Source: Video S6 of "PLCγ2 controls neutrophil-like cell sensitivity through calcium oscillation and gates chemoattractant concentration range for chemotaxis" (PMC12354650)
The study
The authors use human HL60 cells differentiated with DMSO into neutrophil-like cells. They compare control cells (CTL) with cells in which the enzyme PLCγ2 is stably knocked down by about 90% (plcg2kd), and test calcium, Ras and downstream signalling and migration in response to chemoattractants.

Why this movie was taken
To follow Ras activation in live single cells given the chemoattractant fMLP uniformly, at 10 nM by file number (another movie uses 0.1 nM; the supplement's numbering is inconsistent). Top row CTL, bottom row plcg2kd. Columns, left to right: RBD-RFP (red), a sensor that binds active Ras; Alexa 488 (green), a dye mixed with the fMLP to show when it arrives; transmitted light; merge. Cells sit on fibronectin-coated glass; confocal microscopy. Printed clock 0 to 1.667 min, 41 frames, so about 2.5 s apart. Printed scale bars 10 µm; the rows are at different magnifications.

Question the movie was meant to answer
Where is the active Ras sensor in each cell before and after fMLP arrives, does this change over time, and do the two cell types differ?

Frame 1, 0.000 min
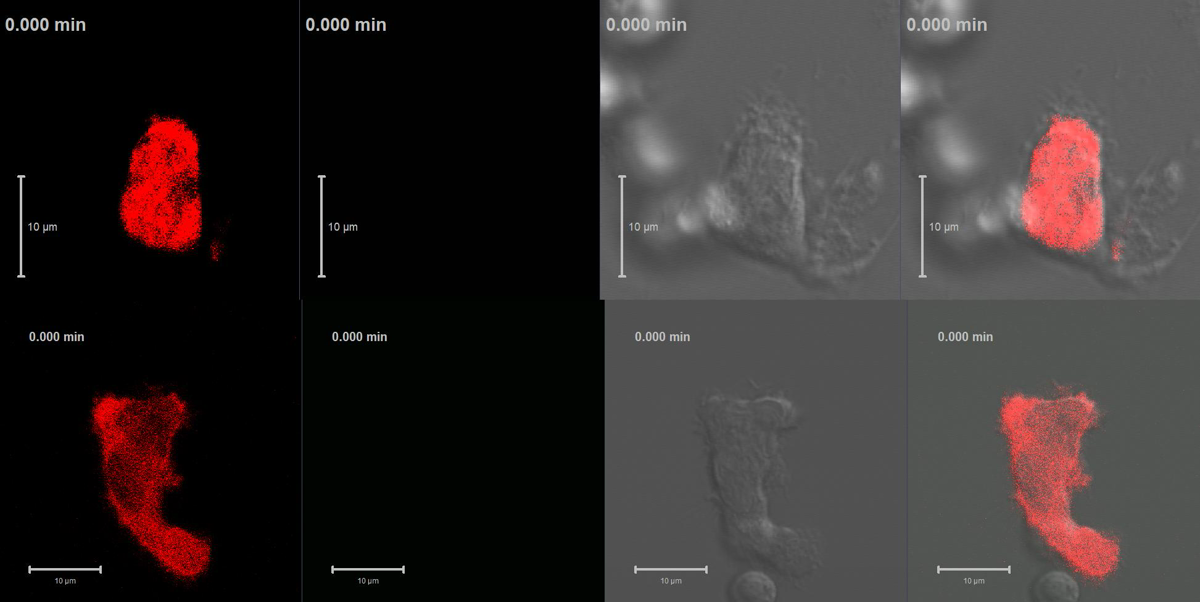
Neutrophils find bacteria by sensing formylated peptides such as fMLP. In earlier work, fMLP binding to its receptor FPR1 releases Gi βγ subunits, and within seconds Ras exchange factors load Ras with GTP at the plasma membrane. Ras-GTP helps drive PI3K and actin assembly for protrusion, while Ras GAPs switch it off again. PLC enzymes, including PLCγ2, make IP3, which releases calcium, and diacylglycerol; both can feed into Ras regulators, so losing PLCγ2 could change how strong, how long or how localized Ras activity is. RBD-RFP diffuses in the cytosol until Ras-GTP recruits it, so active Ras should appear as sensor gained at the membrane and lost from the interior.

Neither cell has yet met the stimulus, since no Alexa 488 is detectable. The control cell holds RBD through its body without a continuous membrane rim, consistent with low basal Ras activity, though near-saturated signal could hide a weak one. Its darker patches are probably nucleus or organelles that exclude the sensor. The plcg2kd cell is already elongated, with more RBD along parts of its edge, at a corner of its broad end and in its opposite rounded end. This may be basal Ras activity at the cortex, but thicker cytoplasm could contribute.

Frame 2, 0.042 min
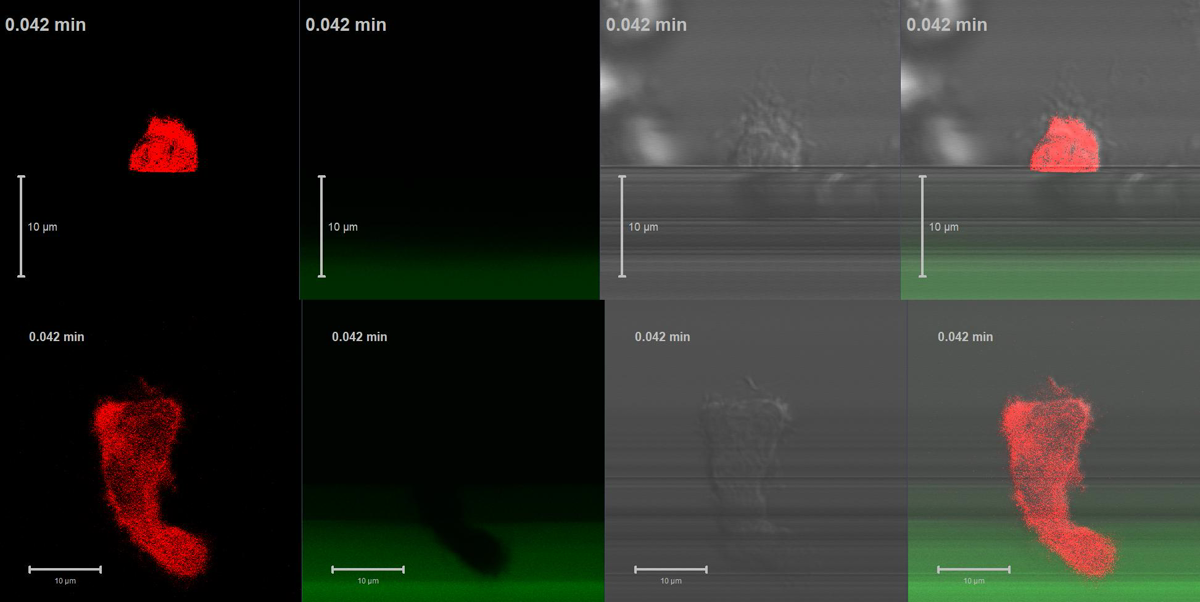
The chemoattractant is just reaching both cells, and neither shows a Ras response yet. The confocal builds each image line by line, so dye appearing only in the last-scanned part probably reflects arrival during the scan, not a standing fMLP gradient across the cells. Receptor binding, Gi release and Ras loading have had perhaps a second or less.

The plcg2kd cell stands out as a dark silhouette against the dye, showing that Alexa 488 stays outside an intact membrane. Its RBD remains spread through the body, with the same brighter corner and no new rim. A thin RBD-containing projection has lengthened from its broad end while a small side projection has shrunk. The lengthening end was scanned before detectable dye arrived, so this is probably spontaneous, basal protrusion.

The control cell has not lost its lower half: RBD and the transmitted-light image are both disrupted at one scan line, as expected if adding fluid jolted the focus. Its Ras state there cannot be read.

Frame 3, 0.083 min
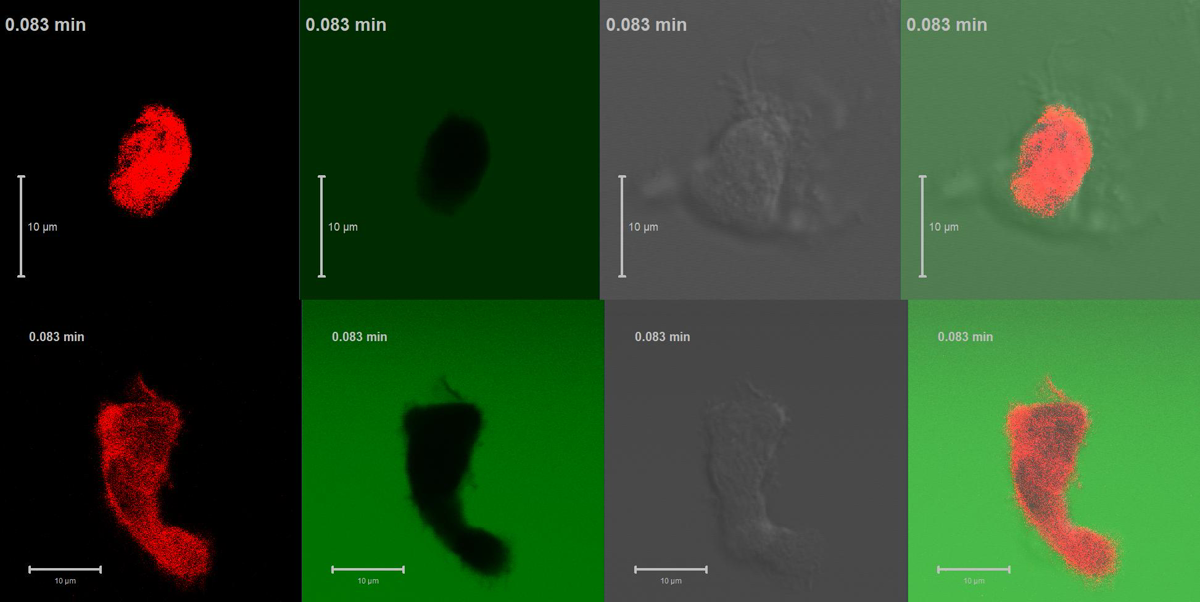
Both cells are now surrounded by chemoattractant, so receptors all around them can signal, but neither has yet moved its Ras sensor. Alexa 488 fills both fields around intact, dye-excluding cell bodies, and the even spread supports arrival during the previous scan rather than a lasting gradient. Dye brightness differs between rows but need not mean a different fMLP dose.

The plcg2kd cell keeps RBD spread through its mid-body at the level it had before the dye. Its darker mid-body patch was already there at the start, so it is probably nucleus or organelles that exclude the sensor, not RBD leaving for the membrane. The broad-end corner and the rounded end remain the richest sites. With at most about 2.5 s since detectable dye arrived, receptor binding and Ras loading may simply not have produced enough Ras-GTP to see. The thin projection persists, with no new large protrusion.

The control cell is visible again below the earlier cutoff, confirming that the cutoff was optical, but its RBD section is about a quarter smaller than at the start. The focus has therefore probably shifted. RBD still fills the section without a distinct rim, though saturation and refocusing could mask early recruitment.

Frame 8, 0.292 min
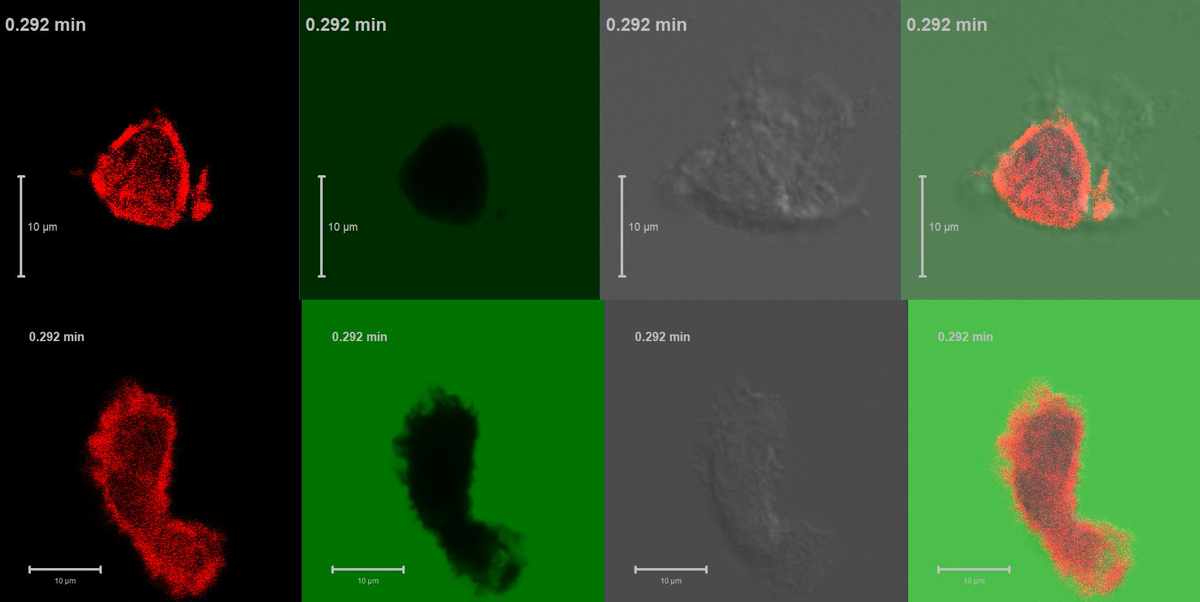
Both cells have now activated Ras around nearly their whole edge, as expected when receptors are engaged on all sides. In the plcg2kd cell, RBD leaves the mid-body and gathers along the periphery within about 5-8 s of dye arrival; by 0.292 min the upper body has lost about a quarter of its sensor.

The control cell loses interior RBD from about 0.125-0.167 min, when a brighter crescent caps its upper end, and shows a clear, thin rim by 0.208 min that strengthens up to now. Its interior falls by more than half. A scan disruption at 0.167 min and a sudden change in outline hide the exact onset and part of the amplitude, so the rows cannot be ranked by speed or strength.

The plcg2kd cell also pushes out ruffles: its section grows by roughly 30%, the dye-excluding silhouette turns ragged, and the thin projection merges into a broad, RBD-rich fringe. Ras-driven PI3K and actin assembly probably power this, though the folded membrane adds signal. The control's separate RBD patch is probably a ruffle joined to the body outside the optical section. Losing most PLCγ2 evidently does not prevent initial Ras activation.

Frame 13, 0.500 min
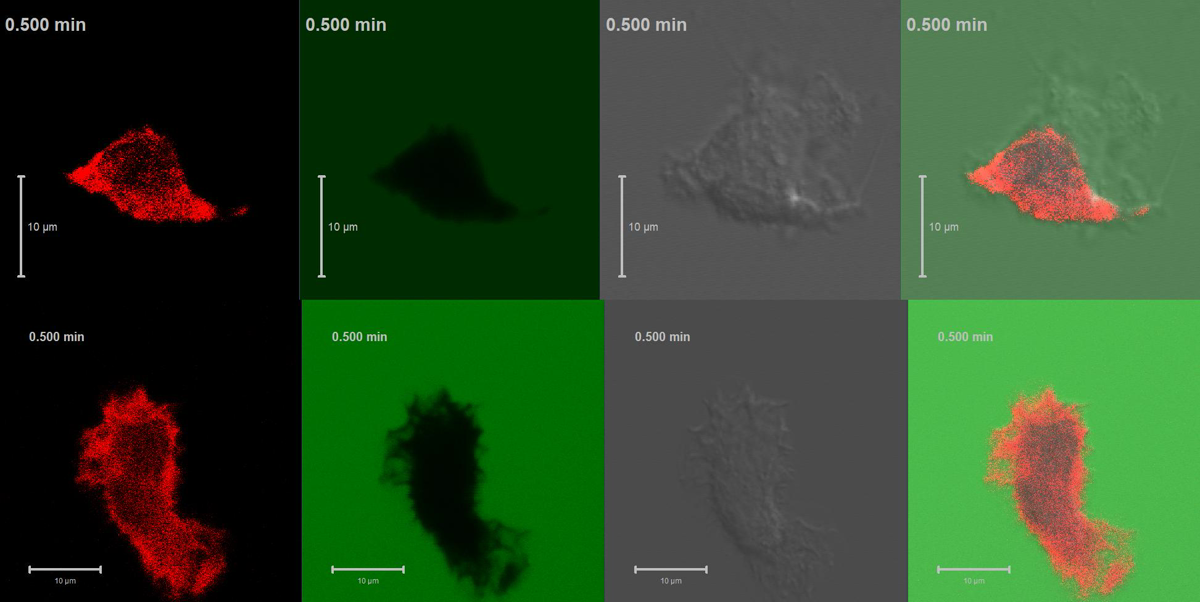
Both cells are past the peak of Ras activation around their edges. The control's thin rim is sharpest and most complete at about 0.417 min, then thins; by 0.500 min it is broken along the upper body and the side facing the former RBD patch. Sensor now concentrates in two opposite pointed extensions. One grows out from about 0.333 min; the other forms as the patch joins the body by 0.417 min, supporting the earlier ruffle interpretation. The deep interior stays depleted, so much sensor is still held at the periphery and active Ras is being redistributed more than switched off. Ras GAPs probably trim the cortex while local feedback sustains protrusions, though the nucleus darkens the interior and focus could contribute.

The plcg2kd cell keeps RBD along parts of its edge, but its rim is weakening too: the share of the edge clearly brighter than the interior falls from a little over half at 0.333 min to about 40%. Its ruffles spread at both ends and enclose dye-filled gaps. In earlier work on HL60 cells, calcium helps recruit the Ras GAP CAPRI, and losing CAPRI prevents Ras adaptation at saturating fMLP (PMC9630474). Reduced calcium could therefore prolong Ras activity here, but this cell does not yet show that.

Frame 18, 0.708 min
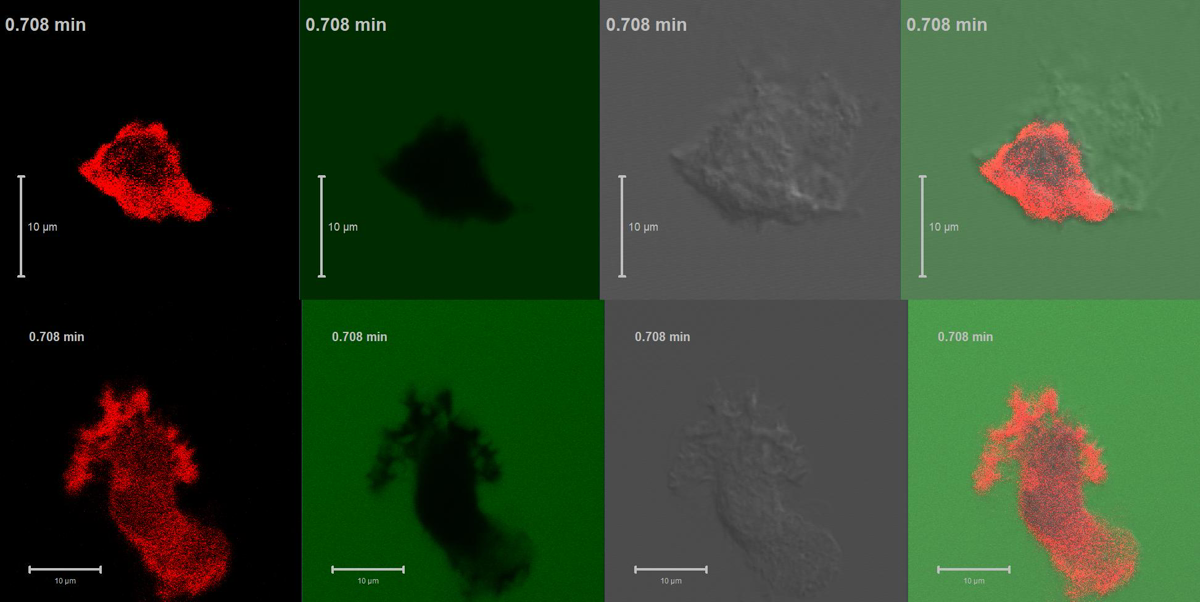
The plcg2kd cell is now polarizing its Ras activity, so the broad response of the last note was not fixed. At its upper end, ruffles grow into branched, RBD-rich lobes that spread to both sides from about 0.583 min. The mid-body loses most of its rim, and at the opposite end the gaps between ruffles fill in, leaving a smoother lobe with diffuse RBD. Local Ras-PI3K-actin feedback probably sustains the upper front while Ras is switched off elsewhere, although membrane folding adds signal at the front and a focus change could smooth the other end.

The control cell re-forms RBD-rich bumps along its upper edge from about 0.625 min, where the rim had broken, while its interior stays depleted. One pointed extension loses its thin tip and blunts into a rounded lobe. Confinement to two extensions was therefore temporary; Ras activity is probably shifting among protrusions, as expected in uniform fMLP without a directional cue.

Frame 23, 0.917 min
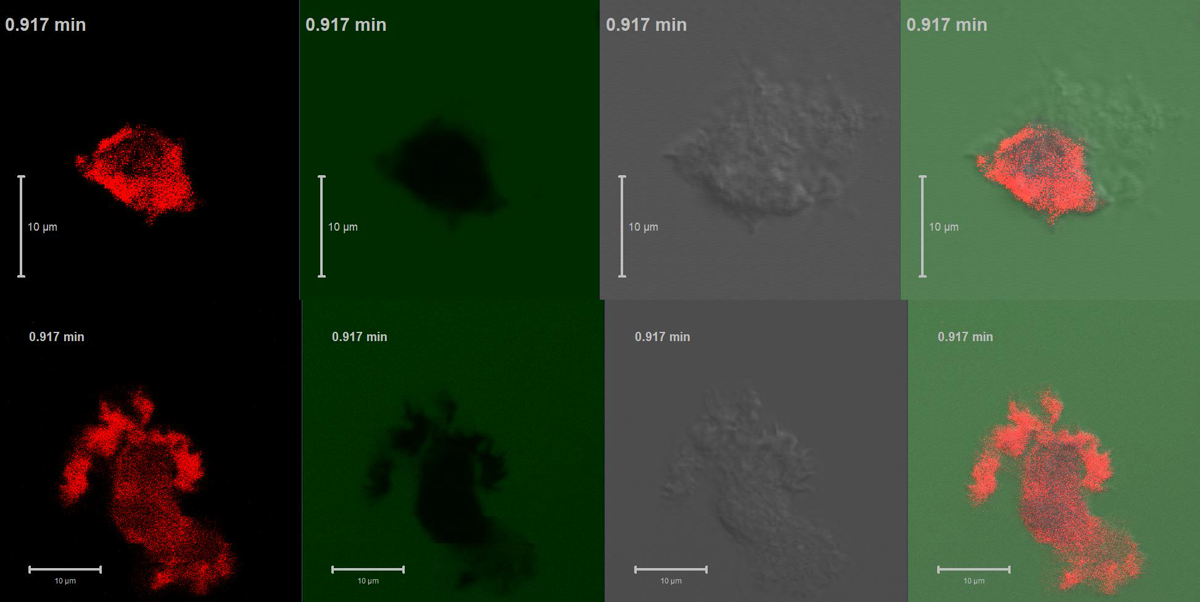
The plcg2kd cell keeps Ras active in its upper ruffles, but its polarity is less settled than the last note implied. The two side lobes stay RBD-rich and persist throughout, while dye-filled clefts separate them more clearly from the body. By 0.917 min RBD again outlines part of the upper body, and the smooth opposite end has become ragged, with small RBD-rich patches. Ras-PI3K-actin feedback probably maintains the upper front while a second, weaker site restarts, though folded membrane or a focus change could contribute. The dye around this cell dims, so bleaching or dilution is possible; falling fMLP cannot be excluded.

The control cell's protrusions are shorter-lived. Its upper bumps flatten by 0.792 min, while its rounded lobe narrows to a point and then shortens by 0.917 min. A small spike appears on the lower edge. The rim is now patchy, strongest along one upper side, and diffuse RBD fills much of the lower body. This fits declining, shifting Ras activity, although bleaching or a change of section could also weaken the rim.

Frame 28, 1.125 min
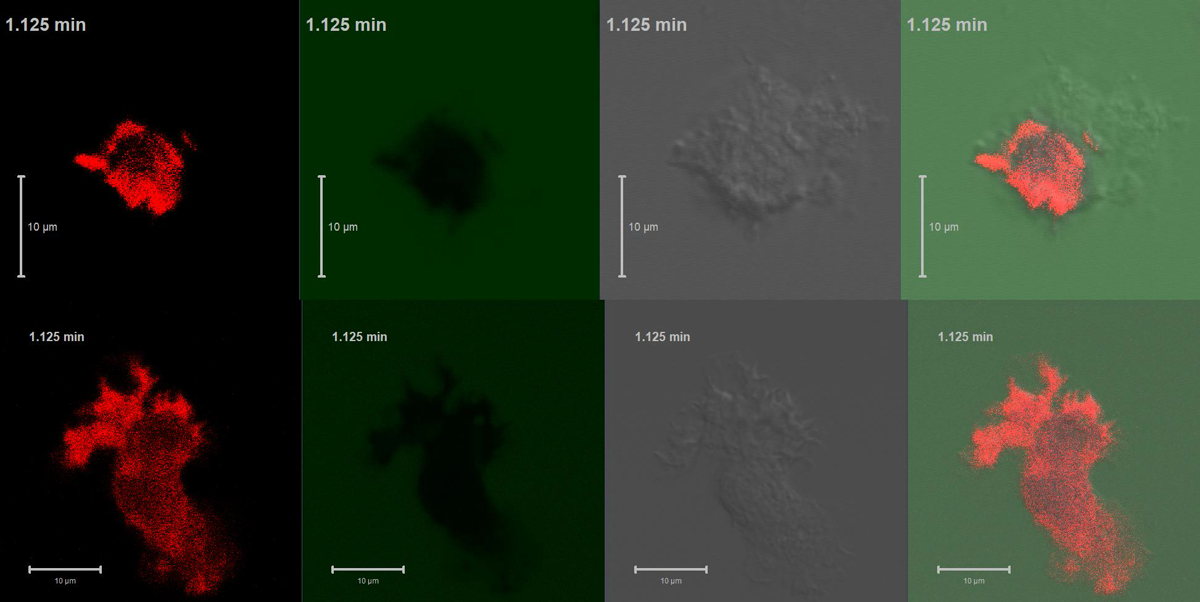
The control cell builds a new Ras-rich protrusion at a site that had just gone quiet. From about 1.000 min its shortened pointed side sends out a thin spike, which thickens by 1.125 min into a blunt, RBD-filled finger that also excludes dye. Local Ras-PI3K-actin feedback is probably driving it. The rest of the cell does not show a matching recovery: the rim stays patchy, and interior RBD falls only slightly. The opposite lower corner shortens and the section shrinks, but the blurring dye silhouette suggests focus is drifting. A small separate RBD patch on the far side, visible from 1.042 min, may be a ruffle joined outside the section.

The plcg2kd cell consolidates its upper front. Clefts between lobes and body narrow as the lobes broaden at their bases, and the drooping side lobe shortens while staying RBD-rich. Where one cleft ran, a round, dye-filled spot a little over 1 µm wide lies inside the front from about 0.958 min. It may be a pocket pinched off between ruffle and body, or a cleft still open above or below the section. At the opposite end one RBD patch fades by 1.083 min and a small one lingers at the tip, so that second site is not becoming a stable front. RBD is diffuse through the mid-body, consistent with little Ras-GTP there.

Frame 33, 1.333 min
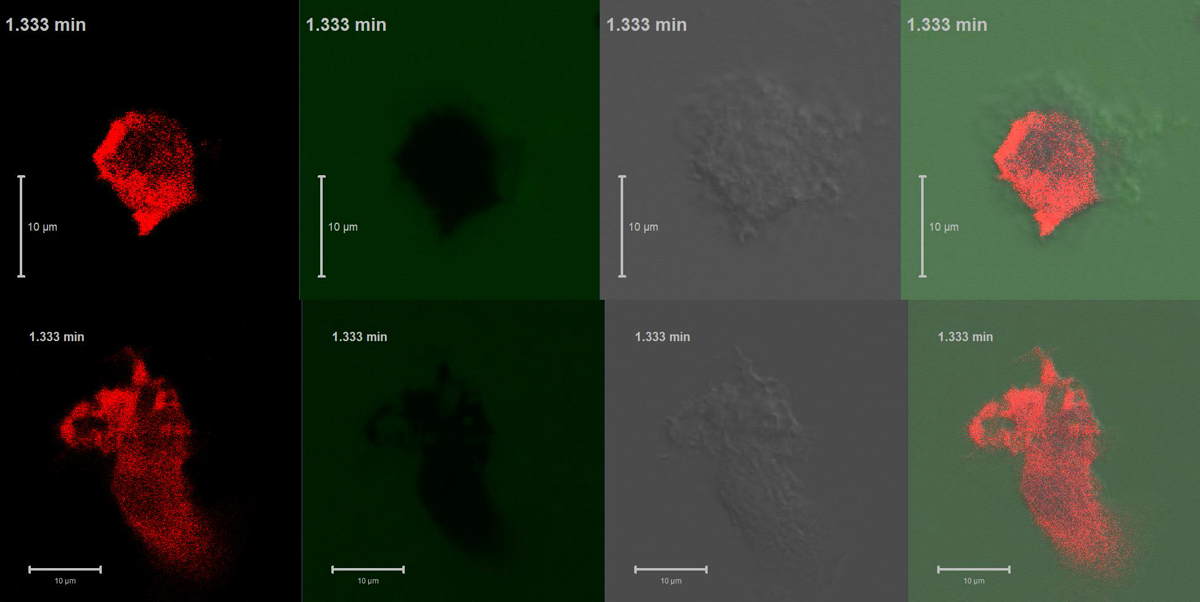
The plcg2kd cell keeps Ras active in its upper ruffles while remodelling them. From about 1.167 min a thin RBD-rich arc grows around a notch beside the side lobe, and by 1.250 min it forms a ring around a dye-filled gap; the opposite lobe splits by clefts. The ring is probably a curling ruffle or cup cut in cross-section. In Dictyostelium, active Ras patches line macropinocytic cups (PMC5154761). The ring itself is not seen to close. However, the smaller dye spot inside the front, about 1.3 µm wide, is now walled by dye-excluding cytoplasm on every side in this section. It could be a fluid-filled vesicle or a narrow invagination; no RBD rim surrounds it. RBD stays diffuse in the mid-body, and the far end fades and shortens. This suits a retracting rear with little Ras-GTP, although that end may also be leaving the section.

The control cell does not truly shrink and regrow. Its RBD area and dye silhouette dwindle until 1.292 min, then both enlarge and sharpen within one frame, while its transmitted-light footprint changes little, indicating focal drift followed by refocusing. The refocused section shows RBD concentrated along one upper side and in a lower point, with no rim on the far side, suggesting asymmetric Ras activity.

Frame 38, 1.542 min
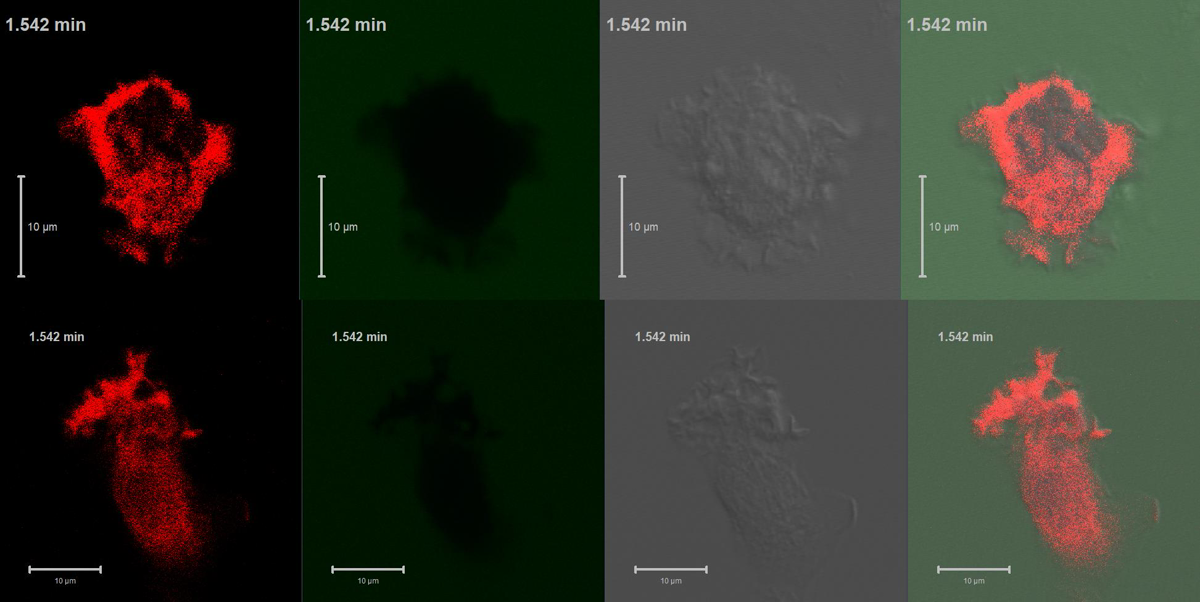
The control cell now shows Ras activity at several sites around its edge, so the one-sided pattern in the last note was at least partly the result of a section that missed its ruffles. An RBD-rich patch appears on the far side at 1.375 min, joins the body by 1.417 min and broadens. By 1.542 min RBD also rims the top, and new patches emerge below the body. Most of the growth of the RBD section is probably focus moving, because the transmitted-light footprint stays nearly the same size. The lower edge is an exception: there a thin lamella appears in transmitted light by about 1.417 min and carries the cell margin outward by roughly 2.5 µm, while the far side draws in. The new RBD patches lie in this lamella, so Ras activity there probably accompanies real protrusion, sustained by local Ras-PI3K-actin feedback.

The plcg2kd cell keeps its single upper front. Its ring-shaped lobe opens by about 1.417 min into a drooping, RBD-rich arm, so that ring was not closing into a vesicle. The small dye-filled spot inside the front stays walled off. The body and rear stay smooth, with diffuse RBD, consistent with little Ras-GTP there. Ras activity thus remains polarized in this cell and multifocal in the control, though this compares only one cell each.

